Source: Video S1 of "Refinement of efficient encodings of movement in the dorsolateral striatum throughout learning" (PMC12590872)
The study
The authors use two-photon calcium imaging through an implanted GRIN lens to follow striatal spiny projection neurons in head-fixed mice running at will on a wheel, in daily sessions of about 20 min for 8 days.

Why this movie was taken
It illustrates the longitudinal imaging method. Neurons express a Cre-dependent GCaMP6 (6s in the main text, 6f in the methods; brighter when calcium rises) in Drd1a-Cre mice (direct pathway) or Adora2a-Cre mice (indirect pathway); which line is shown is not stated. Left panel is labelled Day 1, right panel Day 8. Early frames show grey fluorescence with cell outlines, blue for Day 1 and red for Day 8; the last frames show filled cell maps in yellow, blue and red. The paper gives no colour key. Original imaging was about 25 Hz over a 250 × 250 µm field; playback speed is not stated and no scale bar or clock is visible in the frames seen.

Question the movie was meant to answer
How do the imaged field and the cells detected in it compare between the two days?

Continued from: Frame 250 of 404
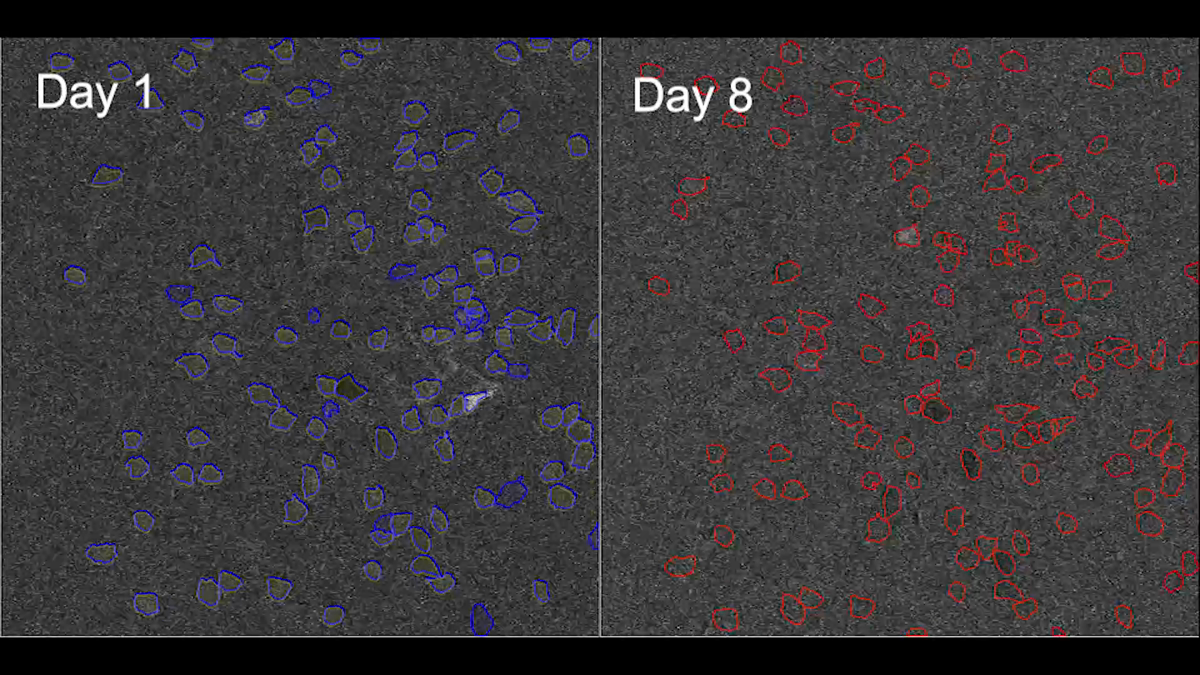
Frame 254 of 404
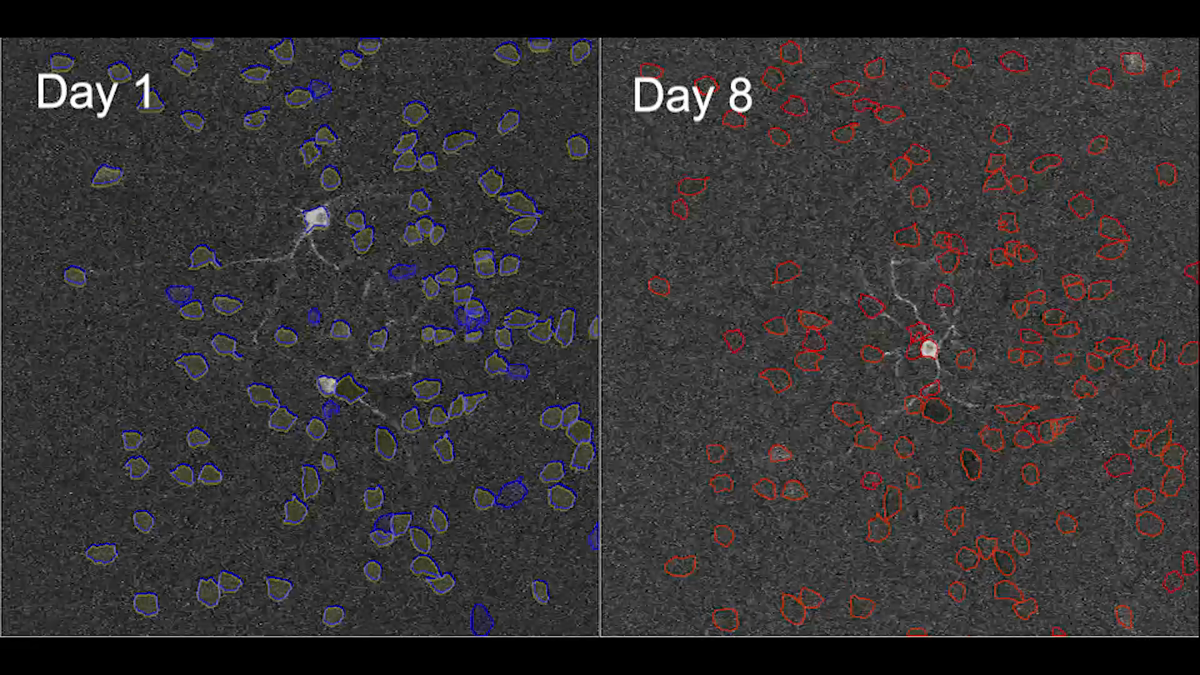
Strong bursts break a quiet spell, and three spiny neurons load calcium through soma and dendrites within one step. On Day 1 the triangular neuron drains, only weak signals remain, and then the upper neuron lights with long branches while the central cell's small left neighbour fills its soma and two rightward dendrites. These two have fired in the same step several times before, more often than chance overlap would predict, so shared input is a reasonable reading. The neighbour's branches follow the courses they took in its earlier bursts; some processes higher up cannot be assigned.

On Day 8 the upper neuron's weak rise ends and scattered cells take brief turns. The small round neuron above the central cell then fills a radial arbor. With spines too fine to resolve here, this branching is the best sign of cell type, and its spread suggests a strong burst with back-propagating spikes or dendritic depolarization.

The central soma stays dark on both days although processes pass beside it. The round Day 8 cell sends one thin branch down and then rightward past it, distinct from the branch that left the central soma itself in that cell's own bursts.

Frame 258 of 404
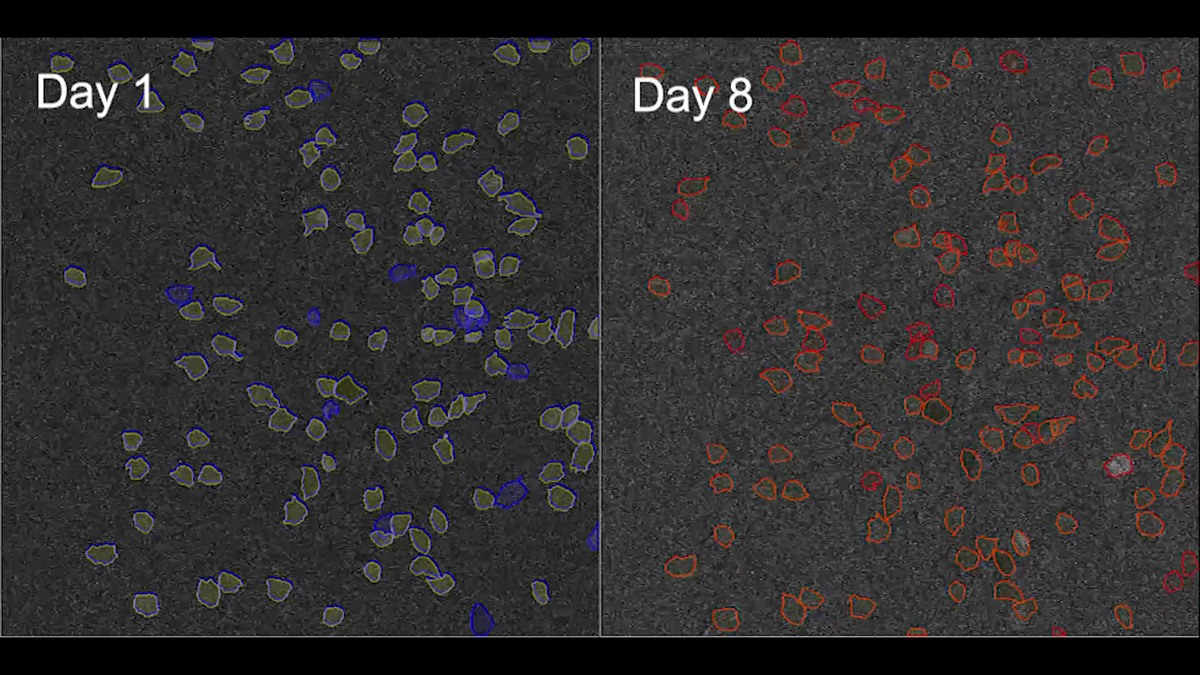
The burst-firing spiny neurons clear their calcium, and both populations return to quiet. On each day the dendrites fade first: the upper Day 1 neuron and the round Day 8 neuron lose most of their branch signal while their somata stay bright, and those then drain over the next few steps, again fitting faster clearance in thin branches. A scattered Day 1 group, one cell left of centre and several lower and toward the far edge, flashes together and mostly drops out at once. A far-edge cell again fades last. Shared input is possible, but the cells are few.

On Day 8 the upper neuron lights briefly, then a cell toward the far edge does. That last cell has no Day 1 outline at the corresponding position. Likewise, the few unfilled Day 1 outlines lack Day 8 partners where I checked, so the fill probably marks neurons matched across days. Unmatched neurons need not be new or lost; they may have been silent, or outside the focal plane, in the other session.

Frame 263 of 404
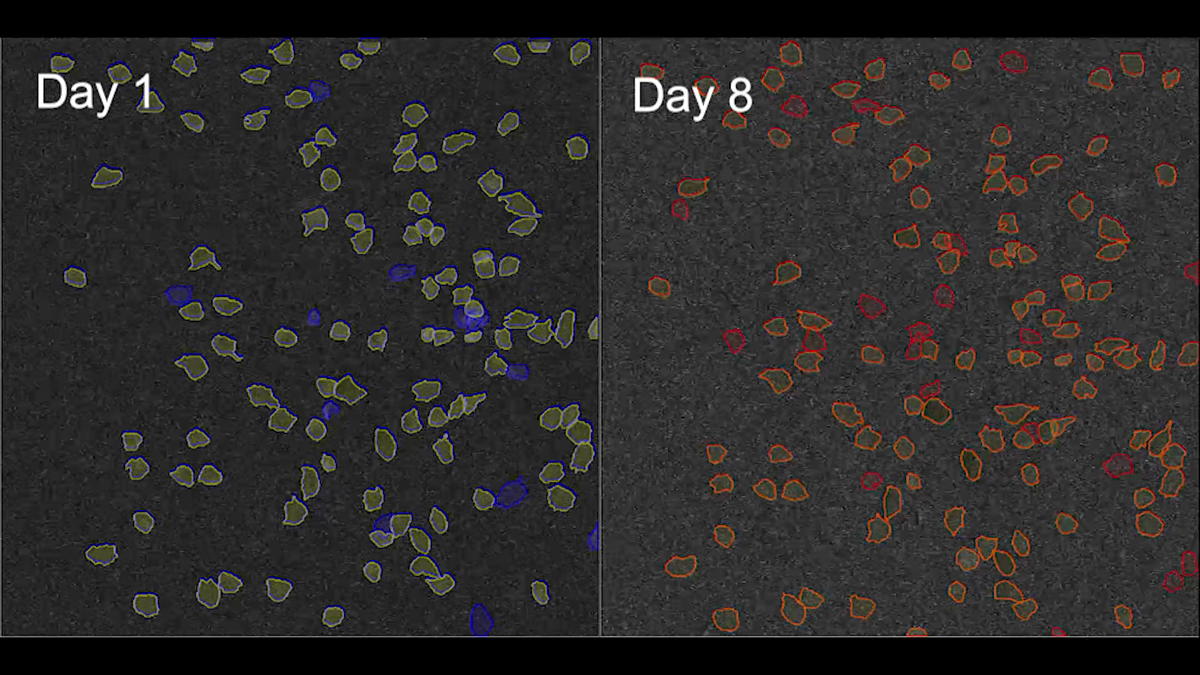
The spiny neurons stay mostly quiet, with brief, scattered transients and no strong dendritic burst, as expected for cells that fire only when enough inputs converge. On Day 8 the unmatched far-edge neuron drains, then lights weakly again, probably a second burst. Two upper cells flash and fade in one step, followed by a small neuron just above the central cell and later a lower neuron that is already fading. On Day 1 the round neuron brightens modestly and fades, and an upper-left neuron lights and clears within a step. These weak rises probably reflect few spikes.

Day 8 outlines now split into two classes, and the far-edge cell falls in the class without a Day 1 partner, supporting the matching reading. Most neurons appear matched. Two unmatched Day 1 cells lie at the field's margin, near partial outlines on Day 8, so I would correct my earlier note: the small field shift may have clipped some cells rather than left them truly partnerless.

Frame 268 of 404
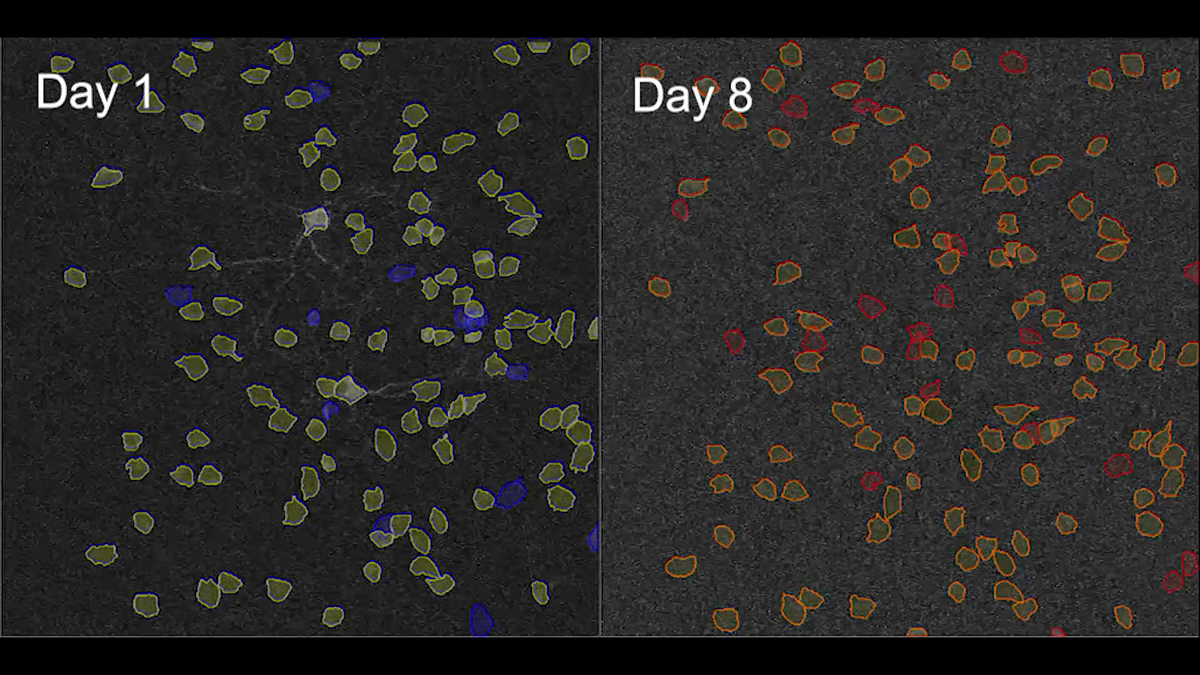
The central Day 1 spiny neuron ends its silence with another dendrite-first event. Its branches light faintly, the long rightward branch strengthens, and the soma brightens over the next steps while the finer branches fade. This repeats the earlier order and fits faster filling and clearance in thin branches, although local dendritic depolarization could also start it. The rightward branch joins this soma and follows the same event, so on Day 1 it very probably belongs to this cell; the matched Day 8 soma lit with a branch of the same course in its own bursts, which supports the match.

The upper Day 1 neuron fires twice: first its soma lights alone and clears within a step, then soma and a wide arbor fill together. The first event probably reflects few spikes, the second a burst strong enough to carry depolarization into the branches. The round neuron flares briefly between them.

On Day 8, activity passes from two far-side neighbours to scattered cells, then to an upper-left neuron with thin processes, which fades. The map classes look unchanged.

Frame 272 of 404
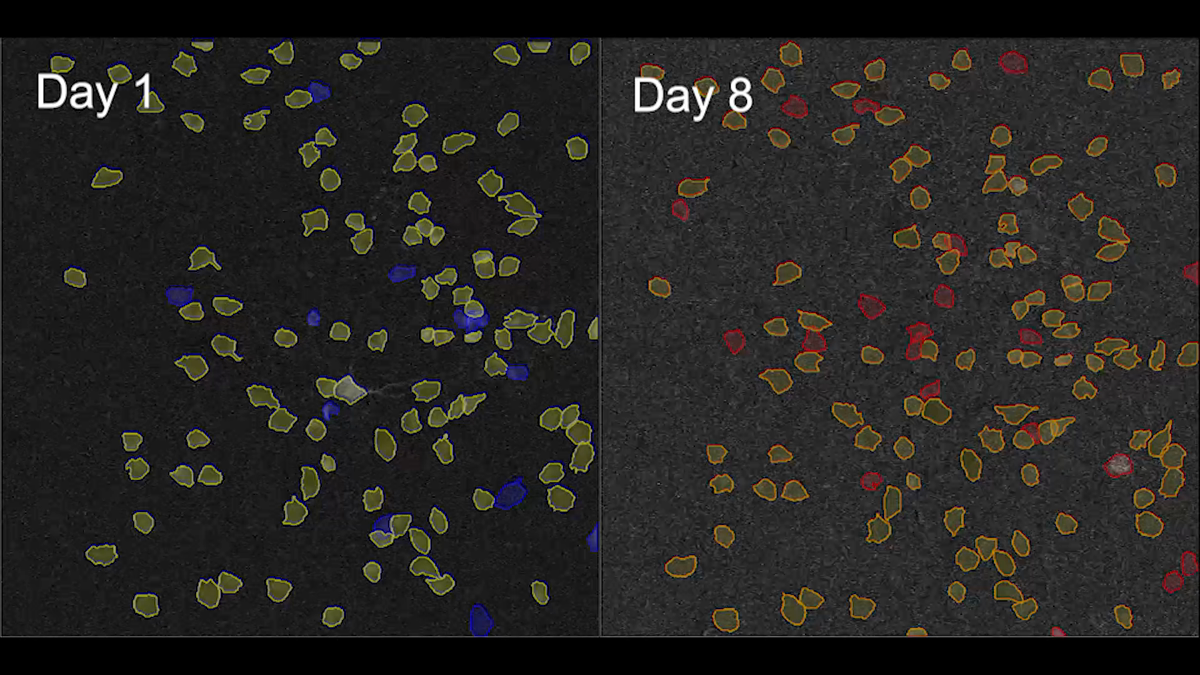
Two Day 1 spiny neurons that were active together now part ways, probably because one stops firing while the other continues. The upper neuron loses nearly all its calcium signal in one step, soma and arbor alike, so any dendrite-first order is too fast to see here. The central soma stays bright throughout, and its rightward branch thins to a faint trace. Because the upper cell cleared so quickly, the central cell's persistence probably reflects continued or repeated spiking rather than slow GCaMP6 decay alone, although indicator level and calcium buffering can differ between cells.

On Day 8, single cells take brief turns. The upper-left neuron dims, relights with faint processes alongside an unmatched central cell, and clears. A small far-side neuron follows, then an upper cell and the unmatched far-edge neuron light together. That far-edge cell's repeated activity shows it is a functioning neuron; perhaps it was simply quiet or out of focus on Day 1.

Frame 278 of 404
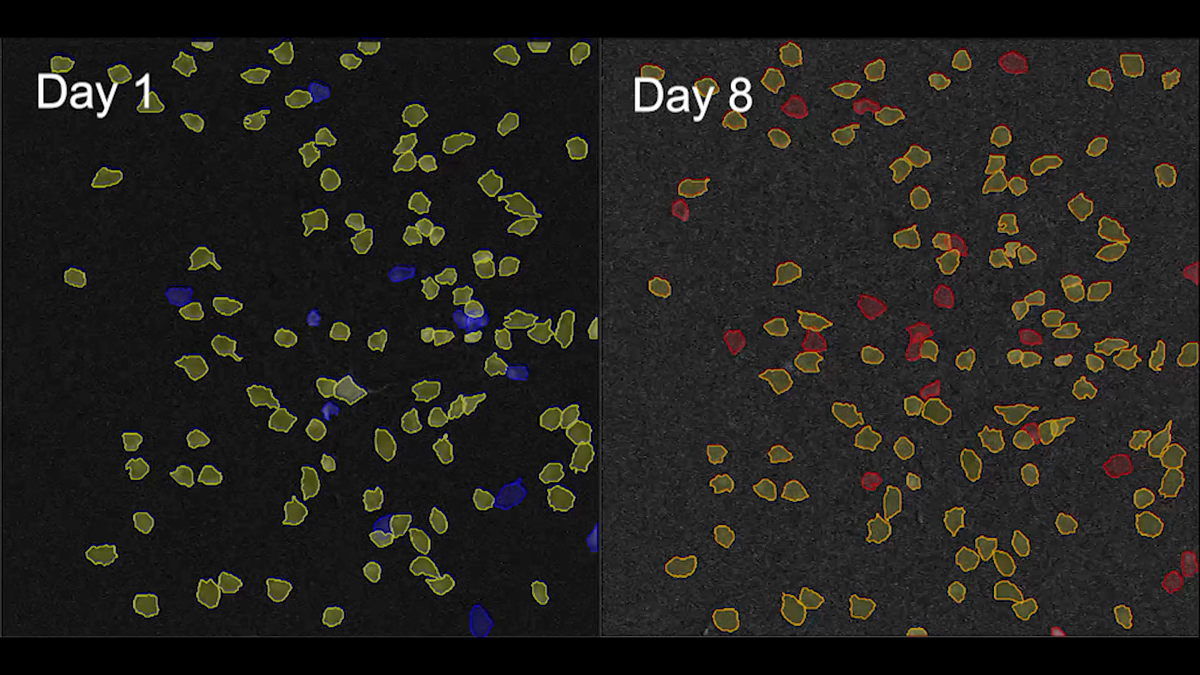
The central Day 1 spiny neuron is winding down, probably because its firing is tapering off. Its soma dims gradually with no new flare, and its rightward branch shrinks to a short, faint trace, again fitting faster clearance in thin branches. This smooth decline weakens my earlier preference for repeated spiking, because slow calcium removal in a heavily loaded soma could produce the same tail.

On Day 8, the neurons active together part at once: the upper cell and the unmatched far-edge cell both lose their signal within one step. Single matched cells then take turns. An upper-central soma lights weakly, then an elongated far-side neuron flares and drains over about two steps as an upper-left cell rises faintly, and finally a small far-side neuron lights for a single step. None shows a clear dendritic arbor, so these were probably modest spiking events, and the field ends quiet. The map classes are unchanged, with most neurons still matched.

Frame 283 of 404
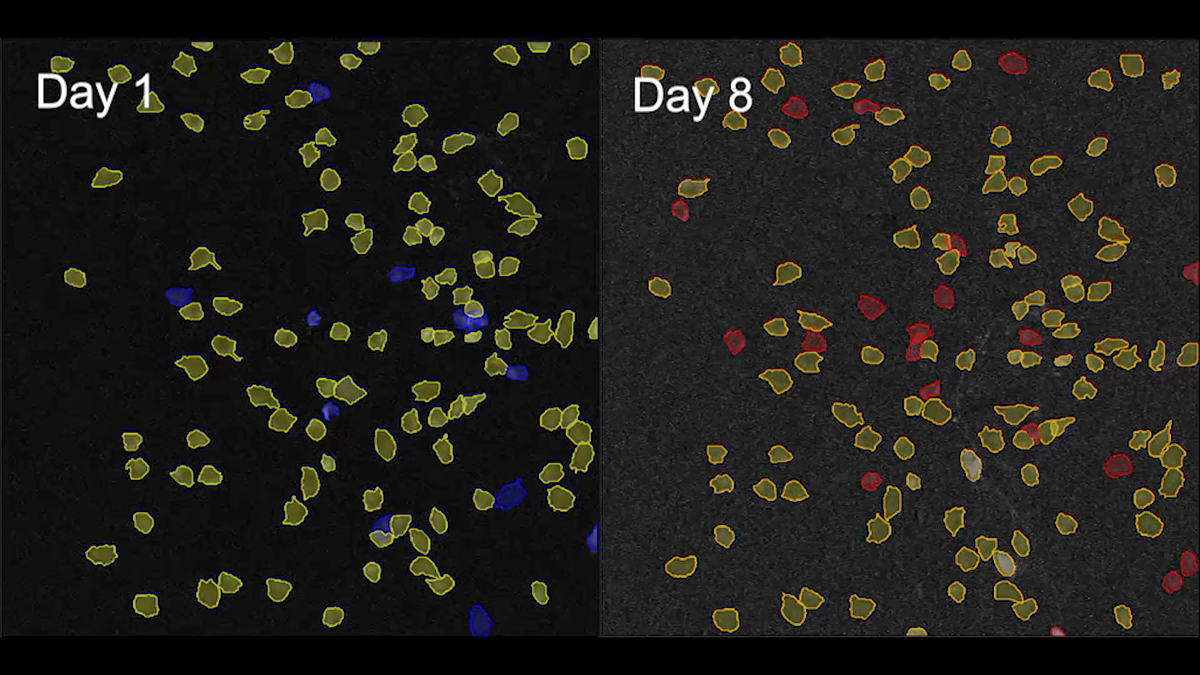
The two matched lower neurons on Day 8 fire together again. They are the same pair seen co-active before, and every burst readable so far in either cell, on both days, has been joint, which makes shared cortical or thalamic input the likeliest reading. Long, thin processes light above the upper cell and between the two while both somata are still dim. Over the next steps the somata brighten as the branches fade, repeating the dendrite-first order and fitting faster filling and clearance in thin processes. Local dendritic depolarization remains possible, and some branches run from one cell toward the other, so they cannot be assigned with confidence. The distance between the somata makes signal mixing an unlikely explanation for their joint rise.

Three unmatched Day 8 neurons flash in turn, each for about one step, so these too are functioning cells, probably firing only a few spikes. The central Day 1 neuron finishes clearing its calcium: its branch vanishes first and its soma then reaches the quiet level of its neighbours, with no new burst visible.

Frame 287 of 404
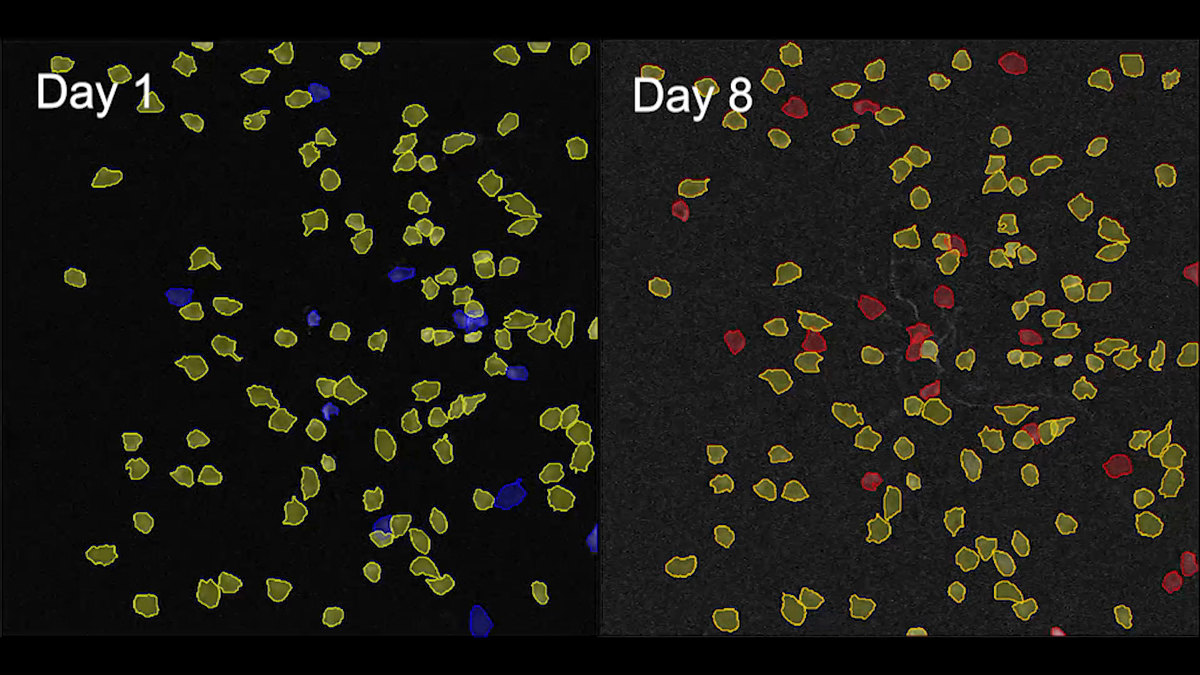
The lower Day 8 pair clears its calcium, and the small round neuron above the central cell then fires a strong burst. The pair's processes vanish within one step, while both somata fade together over the following steps. This is again consistent with faster clearance in thin branches, and it suggests that neither cell fires another large burst.

The round neuron stays dim until the last step, when its soma and a radiating set of dendrites light together, along the same courses as in its earlier bursts. Back-propagating spikes or dendritic depolarization probably carry calcium entry into the branches, too quickly here to tell which compartment leads. One branch descends and turns rightward past the central cell, whose soma stays quiet; it is separate from the branch that left the central soma when that cell itself fired.

On Day 1 a curved trunk and lower branches appear faintly and fade. They retrace the arbor of the elongated neuron below the central cell, so that neuron has probably fired again, with its soma hidden by the map fill.

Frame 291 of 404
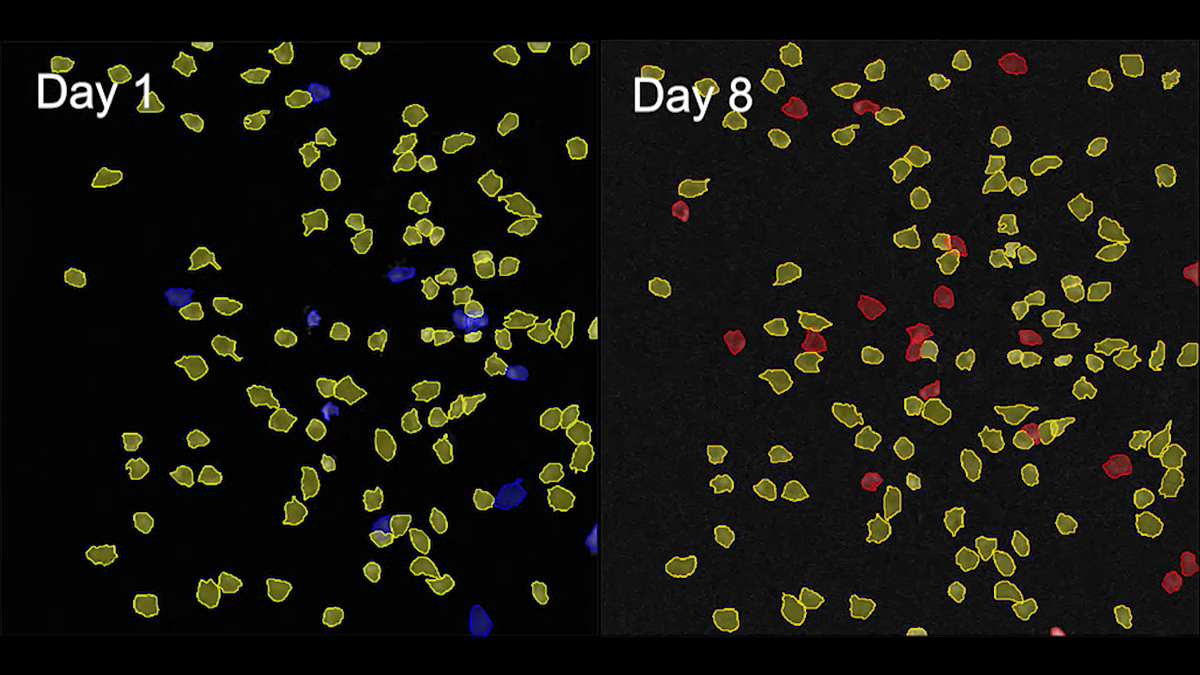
The round Day 8 neuron's burst is short: its radiating dendrites lose nearly all their calcium signal within one step. Two steps later the same branches reappear faintly, so it has probably fired a second, weaker burst. As in earlier bursts, the branches empty quickly, but fill now covers the soma, so its slower clearance cannot be followed. The live signal is also fading out beneath the cell map, already almost gone on Day 1, so the growing darkness says nothing about neurons falling silent.

What remains is identity. The majority class of Day 8 neurons now takes on the same marking as its Day 1 counterparts and repeats their constellation, strongly supporting the matching reading. About a dozen Day 1 and twenty Day 8 neurons stay unmatched, against roughly a hundred matched. The Day 8 excess need not mean new recruitment: a few of those cells lie at the margin, and others may have been silent, dimmer or out of focus on Day 1.

